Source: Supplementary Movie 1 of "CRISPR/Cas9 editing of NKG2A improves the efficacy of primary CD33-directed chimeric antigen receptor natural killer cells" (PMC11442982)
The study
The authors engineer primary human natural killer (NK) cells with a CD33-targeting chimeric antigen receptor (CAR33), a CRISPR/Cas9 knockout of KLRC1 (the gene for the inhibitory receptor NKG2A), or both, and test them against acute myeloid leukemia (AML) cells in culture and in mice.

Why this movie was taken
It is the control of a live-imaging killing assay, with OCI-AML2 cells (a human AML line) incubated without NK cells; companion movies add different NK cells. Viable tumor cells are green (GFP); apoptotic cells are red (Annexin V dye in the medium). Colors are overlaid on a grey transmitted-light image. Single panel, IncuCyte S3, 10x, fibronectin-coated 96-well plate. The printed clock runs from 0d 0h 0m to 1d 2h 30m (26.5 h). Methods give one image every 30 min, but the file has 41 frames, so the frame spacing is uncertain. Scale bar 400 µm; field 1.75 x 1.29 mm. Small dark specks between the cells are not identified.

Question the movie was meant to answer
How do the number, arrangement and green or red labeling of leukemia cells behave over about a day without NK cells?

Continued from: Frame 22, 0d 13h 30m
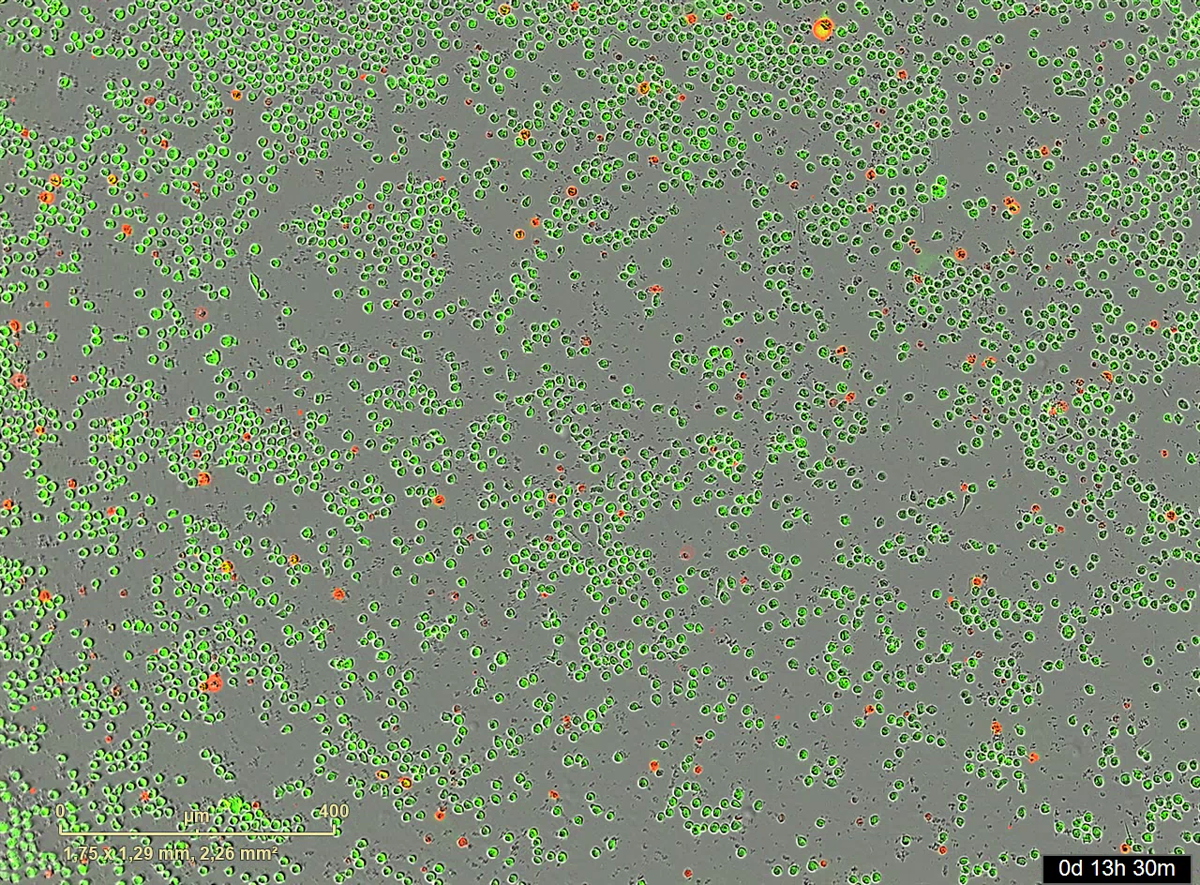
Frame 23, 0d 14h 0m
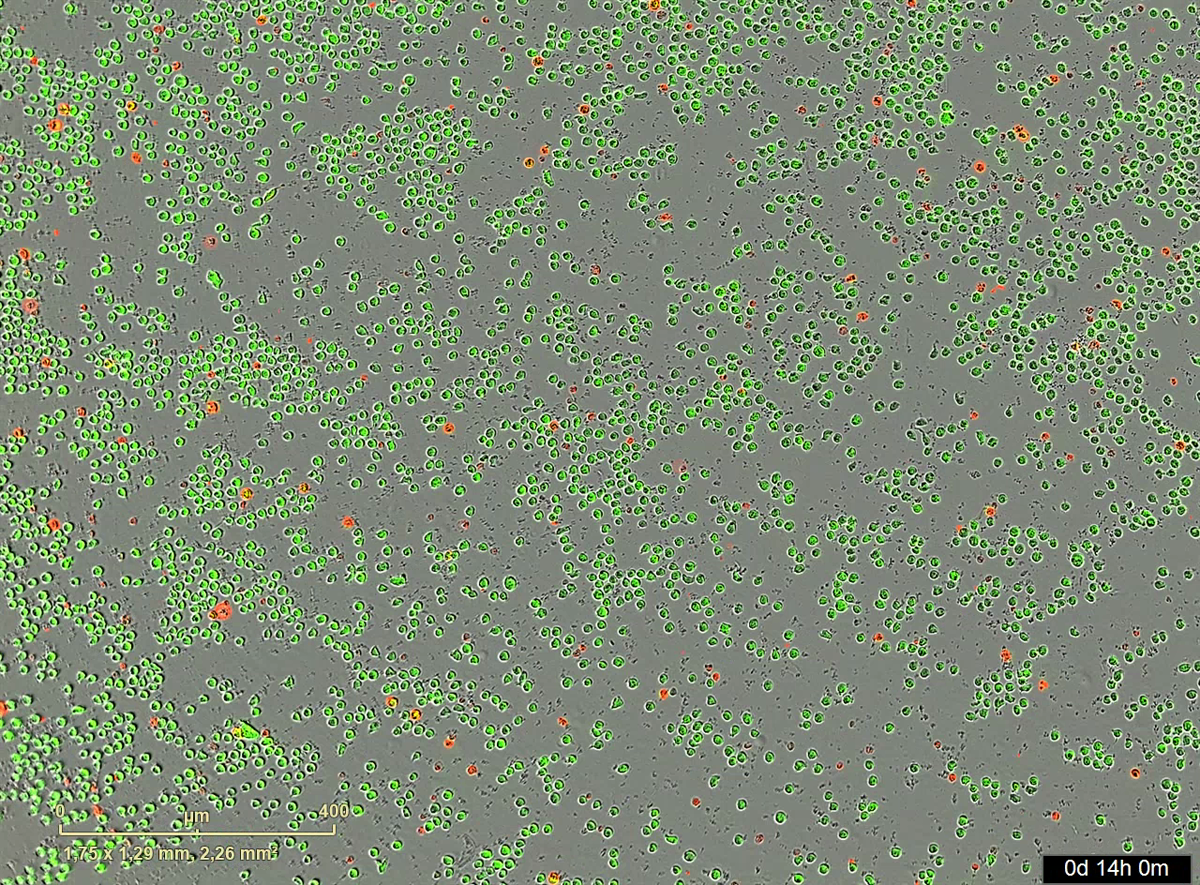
The blasts remain polarised and motile, and one spindle cell has changed direction within half an hour. Measured against nearby Annexin V-positive cells, it has moved only about a cell length, but its long axis has swung round and a thin process now extends toward a neighbouring group. It has probably released one adhesion to fibronectin and rebuilt its actin-driven front elsewhere. A bright GFP-positive knot has drawn out into a wedge, consistent with joined cells pulling together or one spread cell beneath others; the second knot persists.

A large Annexin V-positive cell in a thin upper gap, steady to within about half a diameter until 13h30, moves about two diameters by 14h, although it had no obvious living contacts. Weak attachment and fluid movement now seem as likely as the pushing or dragging I proposed.

Death shows no surge. One blast touching the wedge newly carries Annexin V while retaining GFP. The neighbouring pair carrying both labels keep both signals, so their cytoplasm has not fully leaked out. The largest Annexin V-positive body has left with the field shift, not been cleared.

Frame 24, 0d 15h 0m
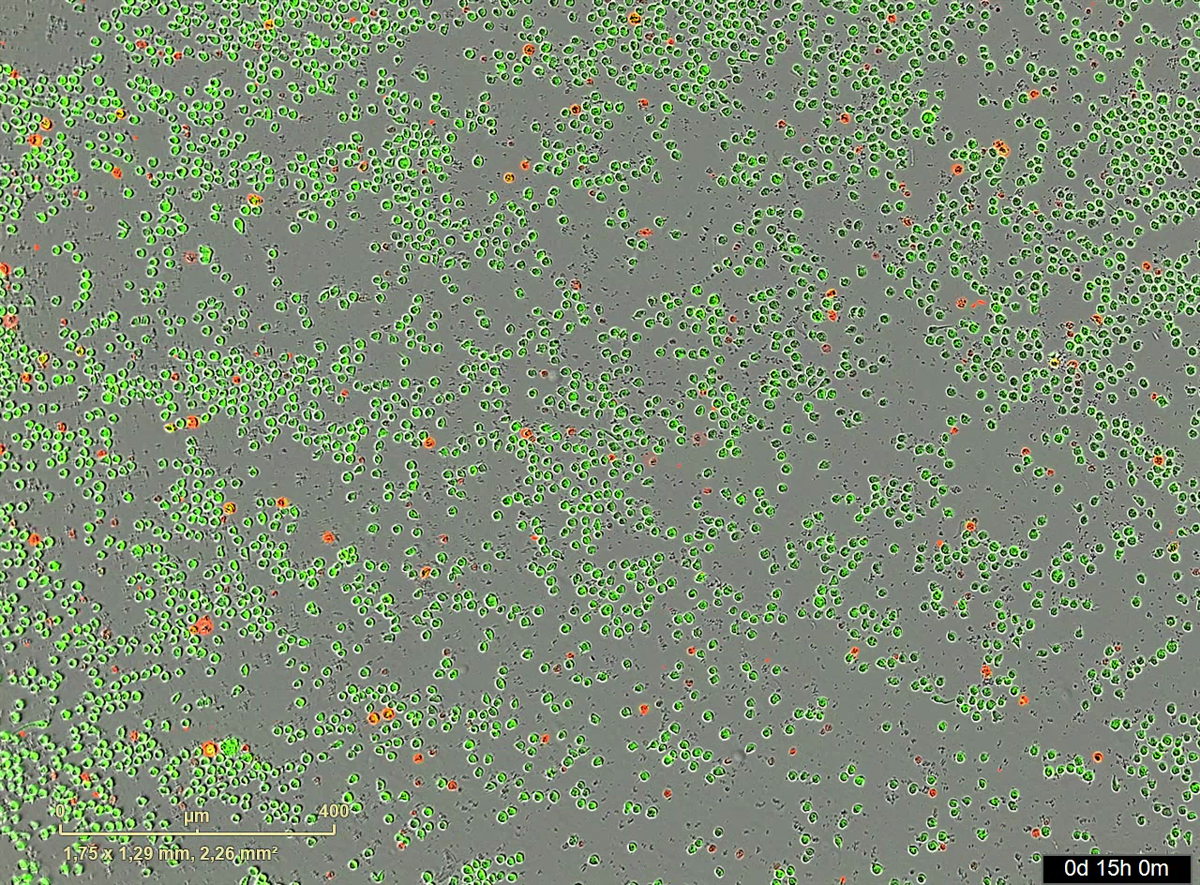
The blasts switch quickly between spreading and rounding, because their hold on fibronectin is probably easily reversed. The wedge seen at 14h has become a broad, mottled, rounded GFP-positive knot, as if adhesions let go and the actin cortex pulled it in. Its texture suggests several piled-up cells more than one spread cell, though a single large cell remains possible. Elsewhere a loose handful of living cells draws into a tight knot, while near the crowded edge another blast stretches into a long spindle.

Several dying cells advance. The double-labelled cell beside the former wedge now looks larger and binds more Annexin V, probably as its membrane fails. The neighbouring double-labelled pair also shift toward Annexin V, and one has moved a cell diameter or more to touch its partner, by residual crawling or passive displacement. A newly double-labelled cell appears beside an older corpse. These losses remain scattered among mostly viable cells, with no spreading front of death. Viable numbers in the area visible throughout rise about 5% in this hour, to some 80% above the start.

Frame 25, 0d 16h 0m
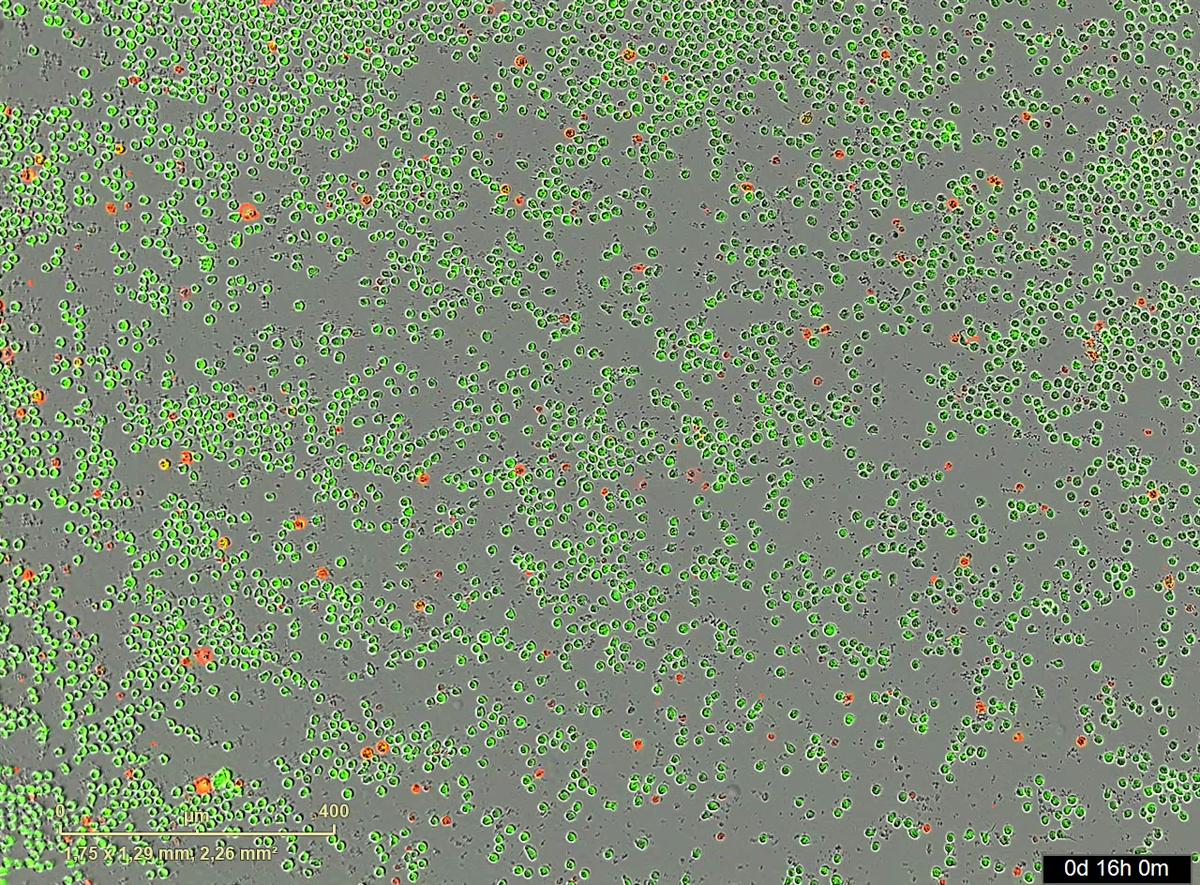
Several blasts appear to move from early to late death while the living cells around them go on rearranging. The cell beside the large mottled knot has lost most of its GFP and now carries mainly Annexin V. In the upper crowded region, another double-labelled cell is probably the one now seen as a much larger Annexin V-positive body, as expected if membrane failure lets the dye in and cytoplasm out. The cell newly double-labelled by 15h still keeps both signals, so the pace again varies.

Against stable dead cells, a few dying cells have moved one to three diameters, several in roughly the same direction. Loose attachment and passive displacement therefore look likelier than the residual crawling I suggested at 15h.

The mottled knot persists, but the small knot that formed by 15h has partly opened, while viable cells crowd more closely around a large corpse. Only a few new Annexin V-positive cells appear, so death remains sporadic and does not spread to these close neighbours.

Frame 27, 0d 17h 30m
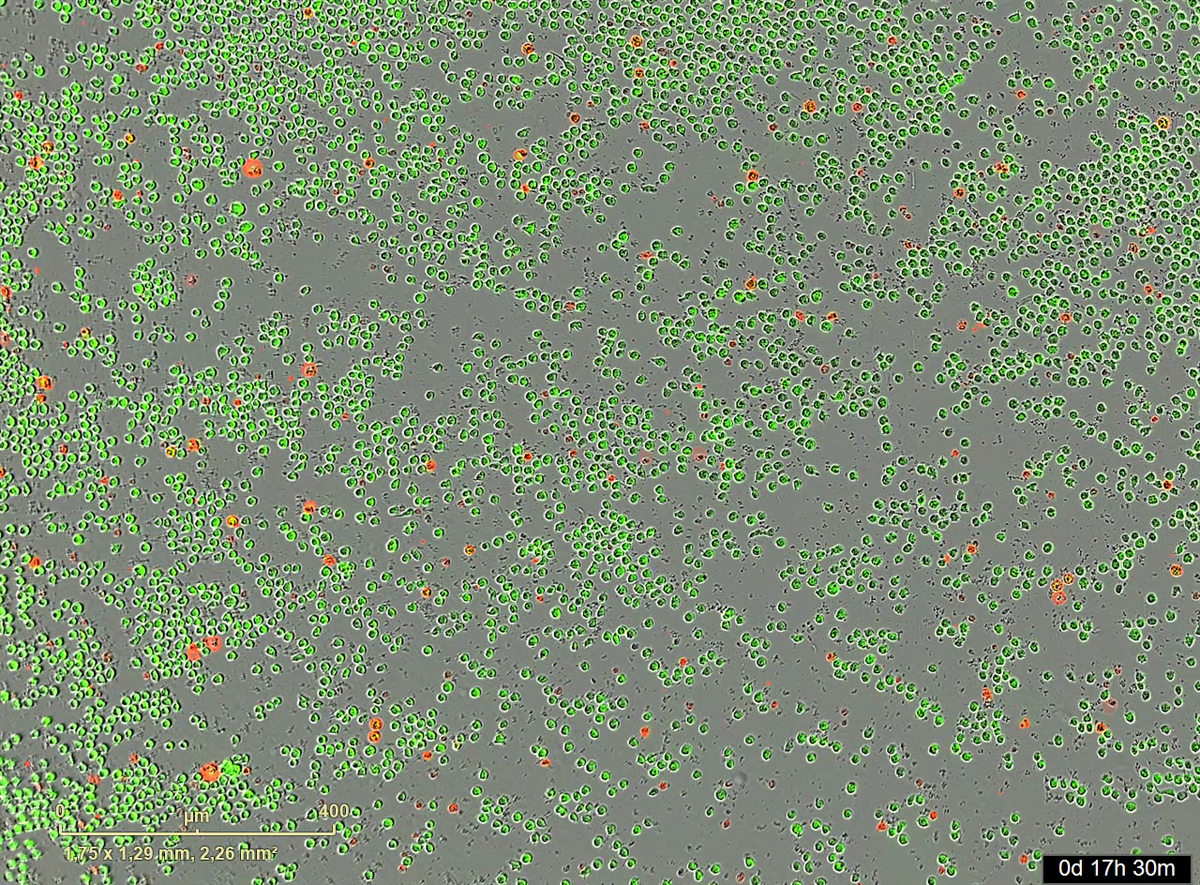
The blasts are regrouping on two scales. A loose handful of living cells draws into a compact, rounded cluster by 17h30 while the small pale dead cell beside it barely moves relative to fixed neighbours, so active crawling, followed by weak adhesion, fits better than flow.

Some dead cells do move. The large Annexin V-positive body in the upper crowded region, which I would have taken as a landmark, travels about three cell diameters between 16h30 and 17h30, and another Annexin V-positive cell shifts similarly. In the touching pair below, one cell swings partly around the other. Loose attachment and fluid motion probably explain this, though living neighbours could be pushing.

One faintly double-labelled cell in a populated patch appears to become a strongly Annexin V-positive cell, consistent with advancing death. A trio of Annexin V-positive cells also appears on the opposite side of the field; a double-labelled cell was there at 16h30, but the others could have drifted in. Most blasts remain viable.

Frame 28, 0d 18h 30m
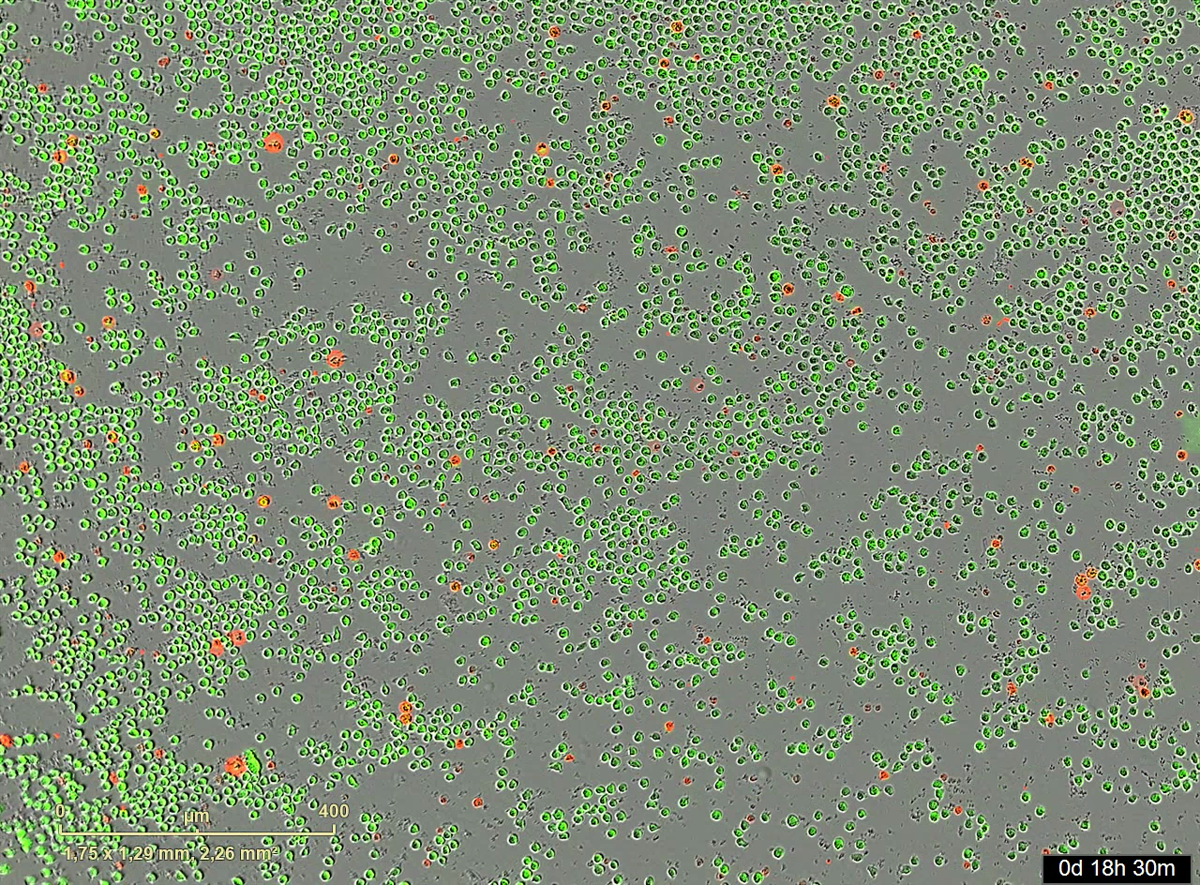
The blasts undo much of their recent grouping within an hour, so the adhesion I suggested for the compact cluster at 17h30 was weak or brief. Beside the small pale dead cell, that cluster has opened into a looser arc; some living cells now lie closer to the corpse, while another loose group has gathered nearby. Angular, stretched cells in the thinner patches fit continued actin-driven crawling on fibronectin. The mottled knot persists, so contact stability still varies.

The large Annexin V-positive body in the upper crowded region moves again, by about one and a half cell diameters, while a labelled neighbour barely moves relative to other dead cells. Loose attachment explains its mobility, but local pushing now seems as plausible as fluid motion.

Death remains sporadic. One cell in a dense living patch newly carries Annexin V while retaining GFP, consistent with early phosphatidylserine exposure. The trio's labelled bodies now touch more closely, without obvious spread to their viable neighbours. The viable population has just more than doubled since the start in the area visible throughout, while the number of Annexin V-positive cells has hardly changed since 3h.

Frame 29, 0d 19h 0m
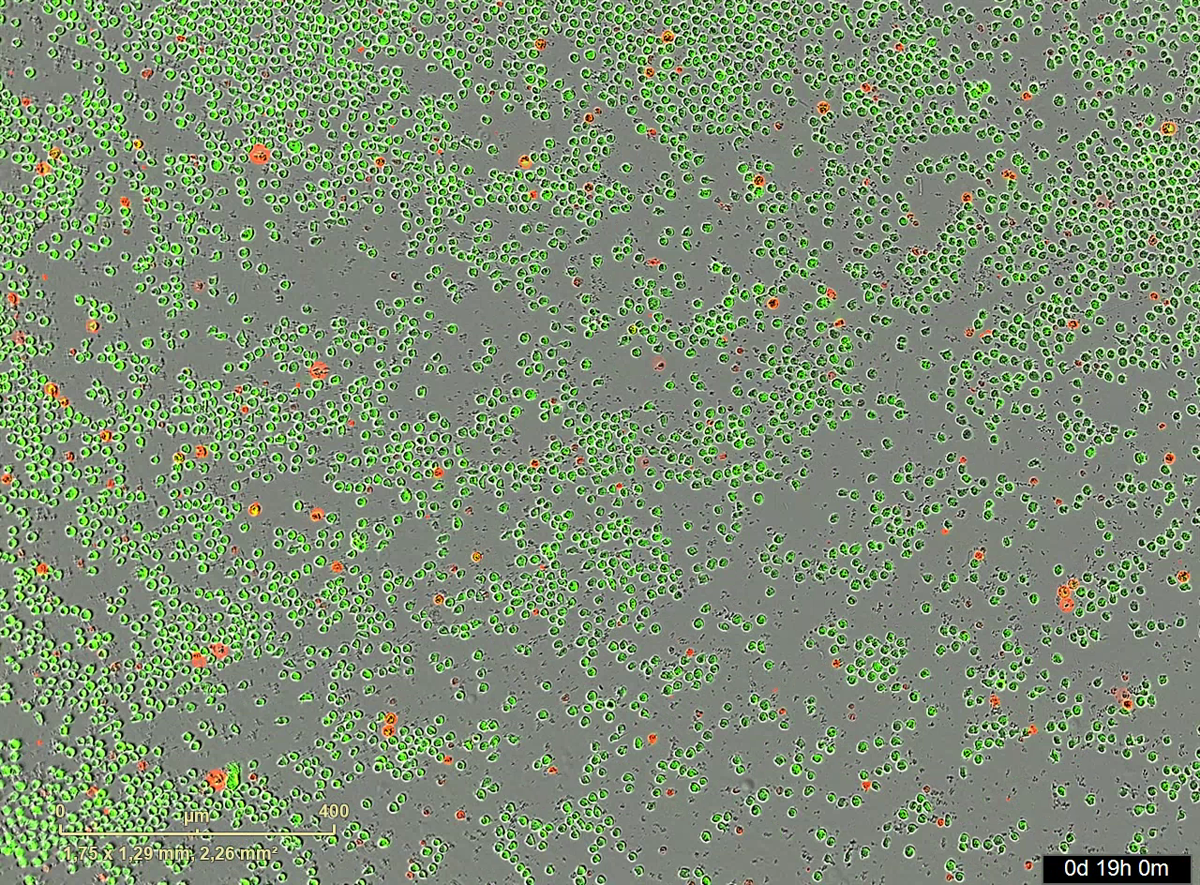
The blasts keep exchanging neighbours, with grouping and dispersal running side by side. Measured against dead cells that hold their spacing, one compact patch in the middle of the field opens out, while a looser group on its far side draws into a rounded cluster. Half an hour is too short for division to do this, so crawling with brief contacts remains the best explanation. The mottled knot persists but appears narrower and presses against the large Annexin V-positive body, as expected if piled-up cells adhere and contract together.

A pale dead cell in a thinly populated gap appears to move about three diameters relative to other corpses. With few living cells touching it there, fluid motion seems likelier than pushing.

Several double-labelled cells keep their GFP, so early-stage death can last at least this long before the cytoplasm leaks out. I see no clear burst of new Annexin V labelling.

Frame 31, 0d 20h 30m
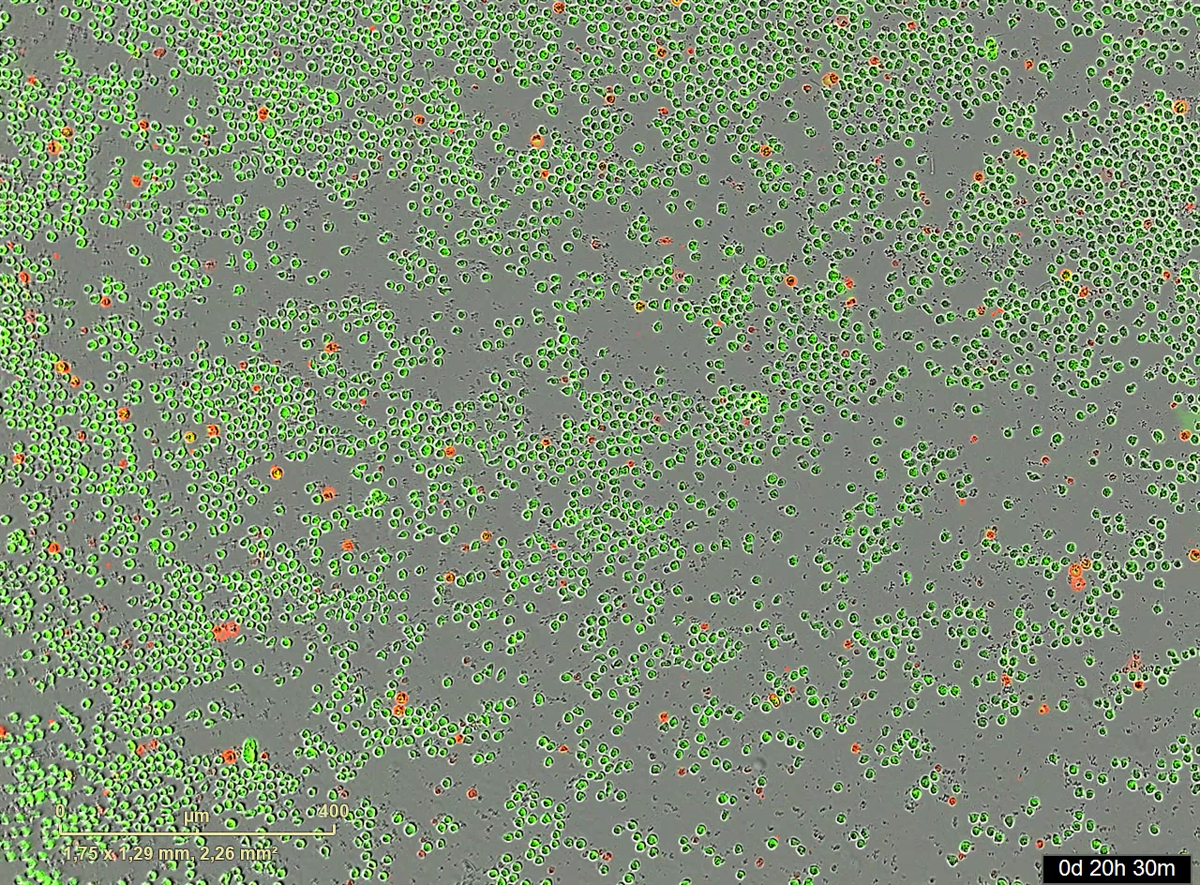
Several swollen dying blasts have probably collapsed, while the living cells go on regrouping. The Annexin V-positive body beside the mottled knot and another below a loose living group are both clearly smaller by 20h, yet still hold their places among other corpses. Failure of a ballooned membrane, with loss of loose membrane or contents, would explain this and favours the collapse I proposed at 9h. Some loss of adherent debris is also possible; the trio stays large, so a general focus change is less likely.

Two other large labelled bodies come together by 20h and stay joined. A nearby double-labelled cell moves over one diameter, then stops; passive displacement is likely for both. That cell has kept its GFP since it was first double-labelled at 11h, so phosphatidylserine exposure need not lead quickly to leakage. A newly double-labelled cell appears in the crowded region opposite, and death remains sporadic.

Near a dead cell, a few living blasts tighten by 20h into a bright knot that persists, probably through adhesion and piling up. The mottled knot also endures. Viable cells rise about 6% since 19h in the area visible throughout, to 2.3 times the starting number.

